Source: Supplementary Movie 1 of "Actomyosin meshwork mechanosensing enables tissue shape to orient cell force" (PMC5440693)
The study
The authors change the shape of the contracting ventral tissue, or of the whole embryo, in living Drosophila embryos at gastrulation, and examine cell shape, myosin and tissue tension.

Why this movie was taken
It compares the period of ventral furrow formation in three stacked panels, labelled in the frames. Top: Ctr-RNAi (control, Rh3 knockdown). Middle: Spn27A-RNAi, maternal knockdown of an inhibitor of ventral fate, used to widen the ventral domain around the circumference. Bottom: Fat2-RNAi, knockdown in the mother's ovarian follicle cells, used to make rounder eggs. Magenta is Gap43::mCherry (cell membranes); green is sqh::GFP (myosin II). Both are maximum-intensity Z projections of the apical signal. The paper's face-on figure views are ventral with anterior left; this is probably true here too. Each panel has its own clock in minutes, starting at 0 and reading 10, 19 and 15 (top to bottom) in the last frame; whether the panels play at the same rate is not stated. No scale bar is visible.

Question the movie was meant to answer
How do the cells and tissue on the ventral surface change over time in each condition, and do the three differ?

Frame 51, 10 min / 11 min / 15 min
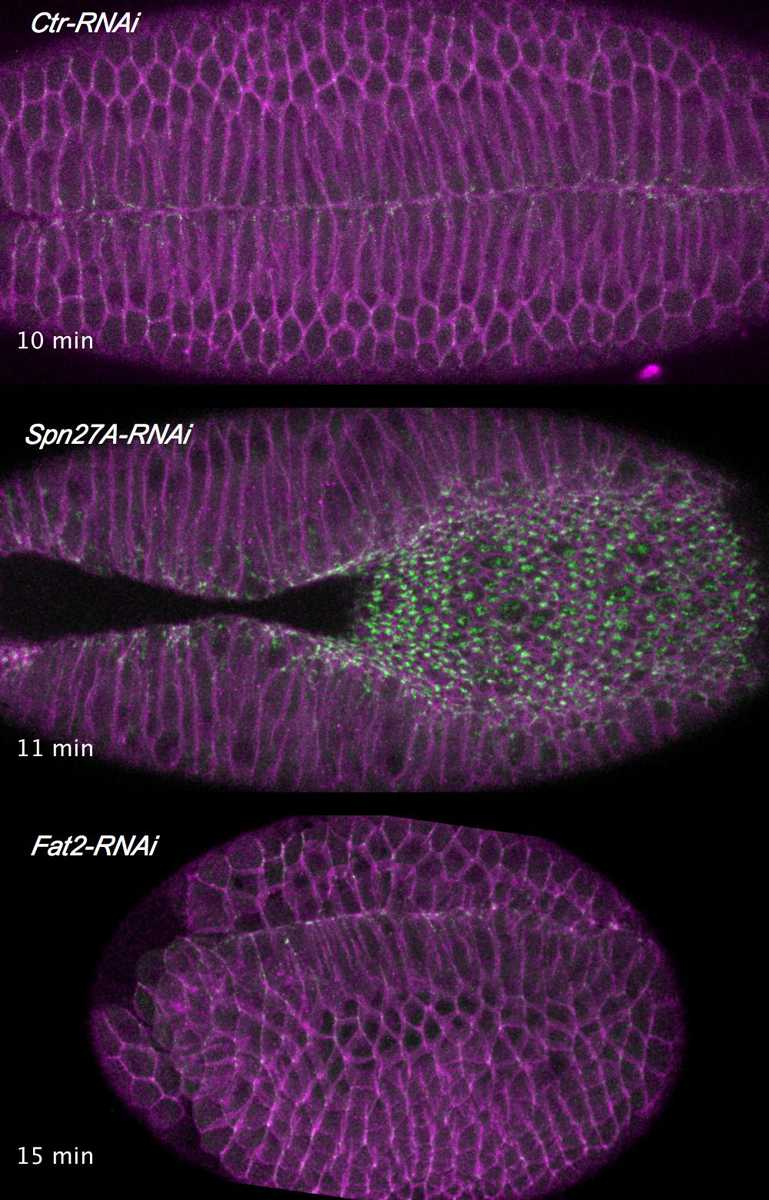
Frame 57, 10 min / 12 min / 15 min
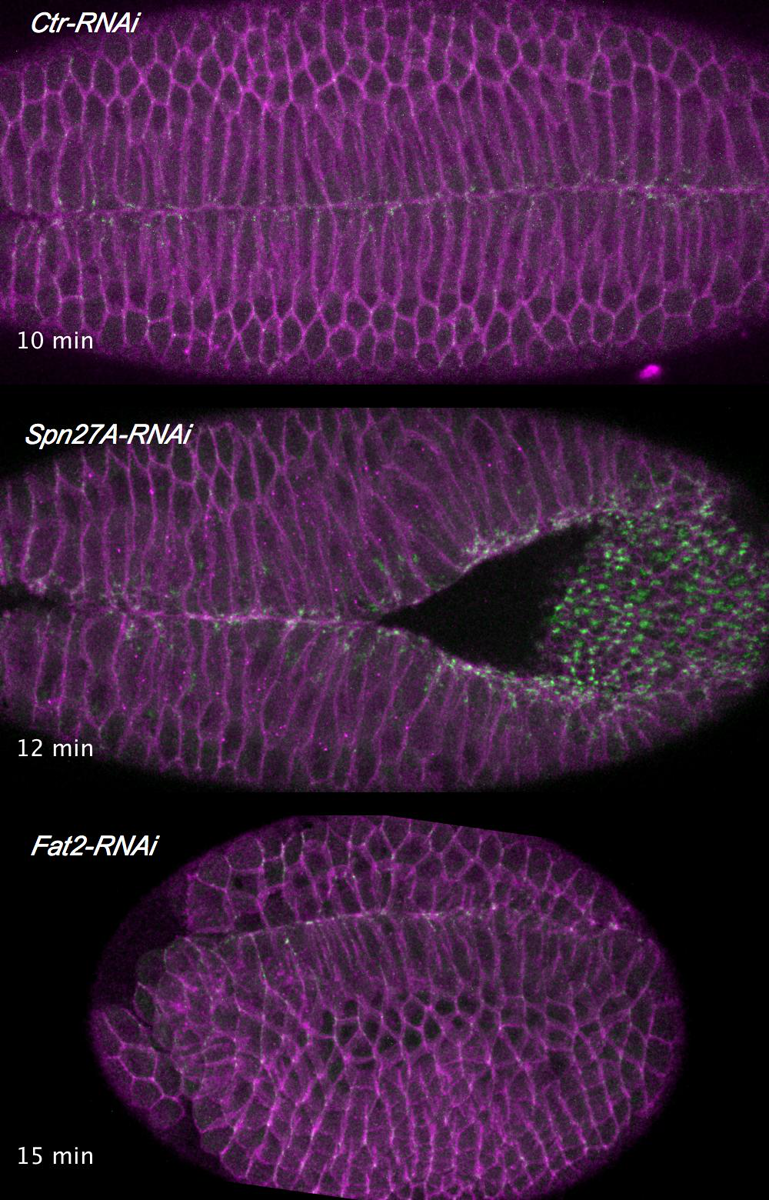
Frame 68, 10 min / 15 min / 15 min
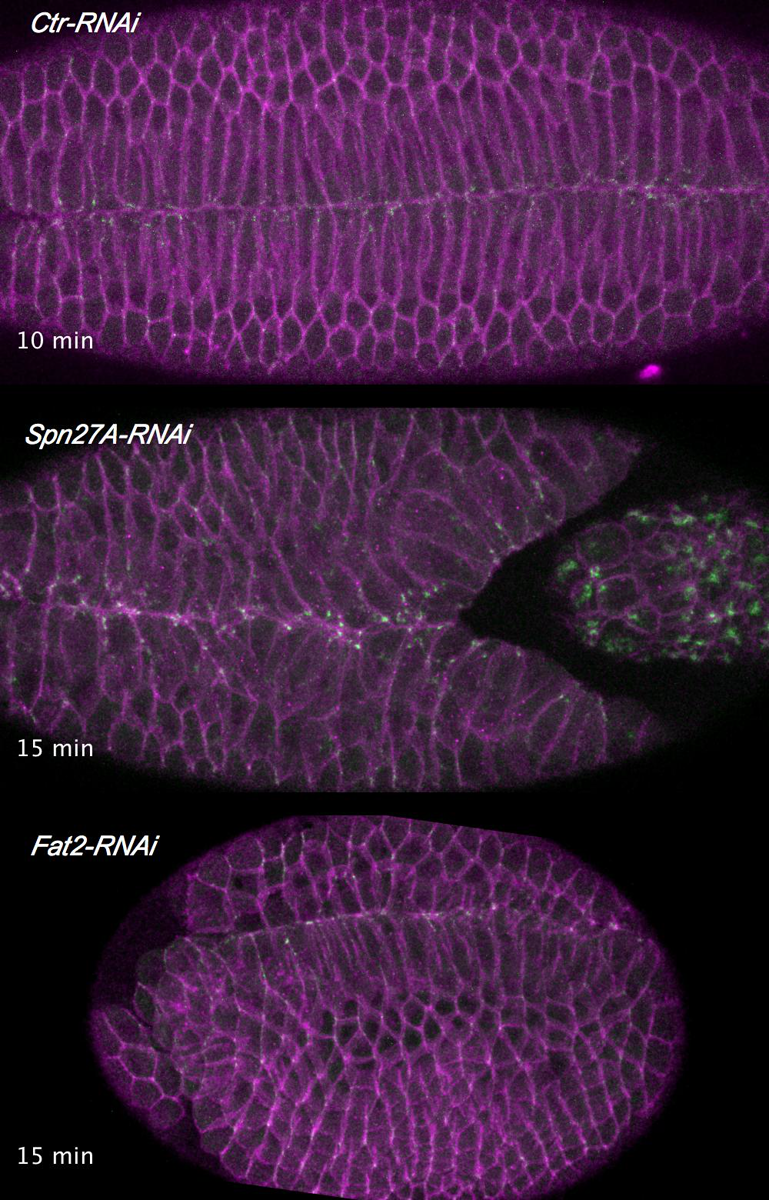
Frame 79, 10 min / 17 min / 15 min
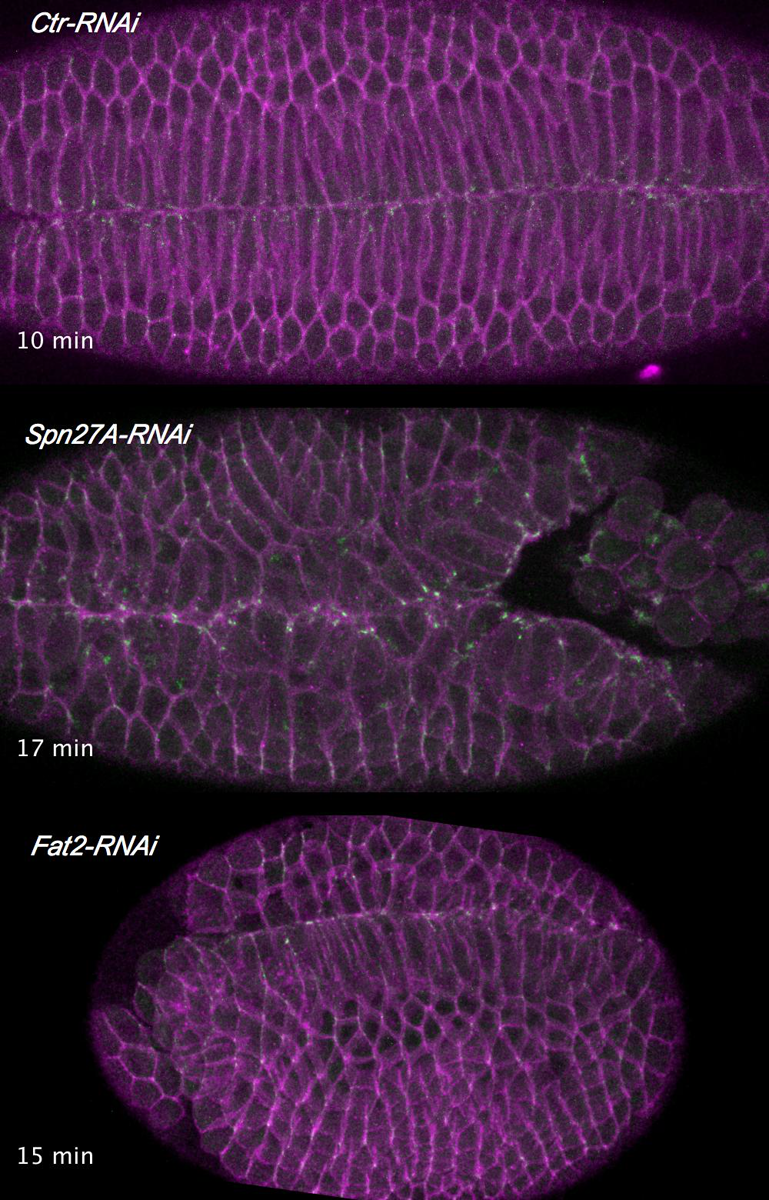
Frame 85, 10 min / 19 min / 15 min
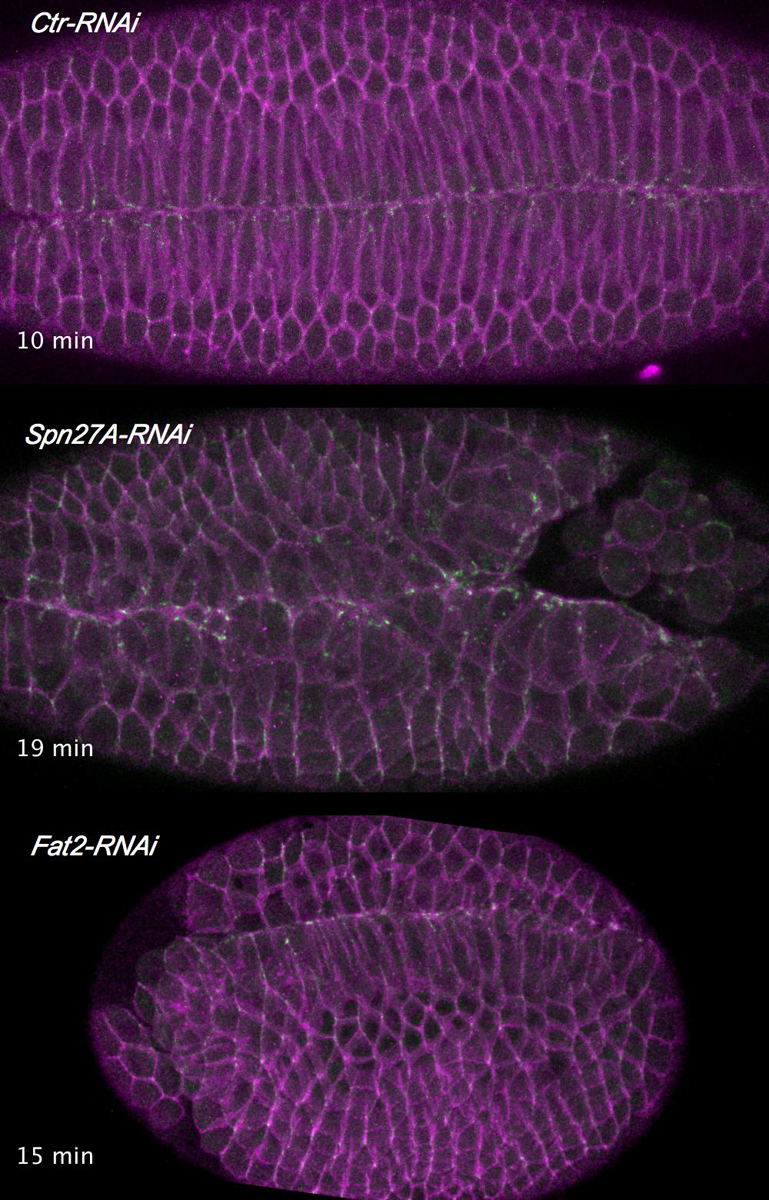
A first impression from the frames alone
Invagination wave reverses, and tissue from the pit side returns to view. The pit edge first advances posteriorly, then moves back while myosin-bright apices drift toward the posterior pole and larger, weakly contractile cells appear from the pit side. The emerging cells may be mesoderm that had been swallowed and is now pushed or pulled out again, a partial unfolding. Drosophila ventral furrow internalisation is usually treated as one-way once cells are deep, so a late reversal with myosin still present would help locate the point of no return. That the returning cells had been inside is an inference.

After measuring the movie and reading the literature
Late pit edge reverses as cells round up
In one fly embryo with a widened ventral region, the last patch of contracting cells stopped folding in: its pit edge moved back about 19 micrometres while cells came into view there and swelled into balls, for a reason the movie cannot settle.

Two tests that matter came out empty or against the favoured reading. No completed division is seen and there is no nuclear marker, and the clear fall in apical myosin brightness comes after the reversal begins, not before. What follows is one event in one embryo.

In this Spn27A-RNAi embryo a pit opens anteriorly and sweeps posteriorly, swallowing constricted mesoderm. Its far edge reaches x=619 at frame 62 and is back at 554 by frame 68, about 19 micrometres in 80 seconds (kymograph). The embryo outline is fixed and no frames in this panel repeat.

The tissue does not travel back with the edge. Patch cells keep moving posteriorly, and in 5 of 5 rows the material at the edge in frame 61 ends 17-35 micrometres behind the edge of frame 72. Area has therefore been added on the pit side. Of three large cells tracked back, two come up at the rim and one lies among apices already in view; none could be resolved all the way from a constricted apex. The patch also shows positive flow divergence over frames 59-70, near zero in ectoderm, but beside the edge this cannot cleanly separate expanding cells from emerging or tilting tissue. The paper's apical projections span only 2-5 micrometres, so reappearance is seen and deep internalisation is not.

The cells then become smooth spheres, roughly 15 micrometres by eye, and pull apart. Patch myosin falls while ectoderm myosin stays level, so this is not bleaching. Mitotic rounding is a reasonable guess: two cells show cortical myosin arcs. Against it, Fat2 mesoderm in Movie 2 stays constricted at the surface to 28 minutes. The first reader's pulled-out tissue remains a serious rival, and could act first with rounding after.

None of the three other movies opened shows the event, and none is an adequate repeat. The paper's text and Figs 1-3 do not report it, nor do the supplement pages read or the peer review keyword passages. Figs 4-7 were not opened.

The kind of event is known: Brd-mutant furrows regress as cells are 'pulled out prior to mitosis', and myosin loss relaxes mesoderm before but not after a transition. What is left as new is a local, unremarked reversal in a widened domain. A histone marker, full-depth stacks and several embryos would settle it.

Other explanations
1. True unfolding: internalised mesoderm pushed or pulled out (the first reader's idea), about 30%. For: 2 of 3 tracked large cells emerge at the pit edge, 5 of 5 rows gain pit-side tissue, and Brd mutants do this 'prior to mitosis'. Against: the ectoderm seam anterior to the pit stays closed to frame 85, and source depth is unknown. It is compatible with later rounding.
2. Loss of adhesion or mesenchymal transition without mitosis, about 12%. For: cells separate into balls, no division seen. Against: cortical myosin arcs on 2 cells fit mitosis better (weak).
3. Pole cells moving into view, about 5%. For: round clustered cells (Movie 10). Against: round outlines appear within a sheet with apical myosin foci and at first share straight borders.
4. Damage or dying embryo, about 5%: not excluded.
5. Focus change, drift, bleaching or splice, about 3%. Against: fixed outline, flat ectoderm signal, no repeated frames.

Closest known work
Nearest, PMC5693868 (opened, passages): in Brd mutants the furrow forms, then regresses 'as invaginated cells appeared to be pulled out prior to mitosis', attributed to raised ectodermal myosin. Same: late reversal near mitosis. Differs: genotype, a furrow reversing, cells tracked before and after. Left as new: one unremarked, local reversal at the far edge of a travelling pit in one Spn27A-RNAi embryo.
PMC8896829 (opened, passages): imposed loss of myosin relaxes constricted mesoderm before a transition, not after. It already addresses the point of no return.
PMC7054018 (opened, passages): review; tribbles and fruhstart repress divisions that otherwise disrupt invagination.
From memory, not found in searches, a lead only: work by Ko and colleagues on mitotic entry reversing apical constriction.
Seen in search results only, not opened: PMC9081377, PMC9187723, PMC6609679.

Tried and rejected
Drift or rolling (outline fixed). Bleaching (ectoderm myosin flat). Repeated frames (none in this panel). Swelling of cells already in view as the whole cause (5 of 5 rows gain tissue beyond the old edge; 2 of 3 large cells emerge there). Pole cells. Myosin loss as trigger: not supported by timing. Completed division: searched by eye, 0 found. Backward flow tracks inside the black pit are meaningless and were used only after cells appear. Following a cell from constricted apex to sphere: attempted, 0 of 3 resolved.

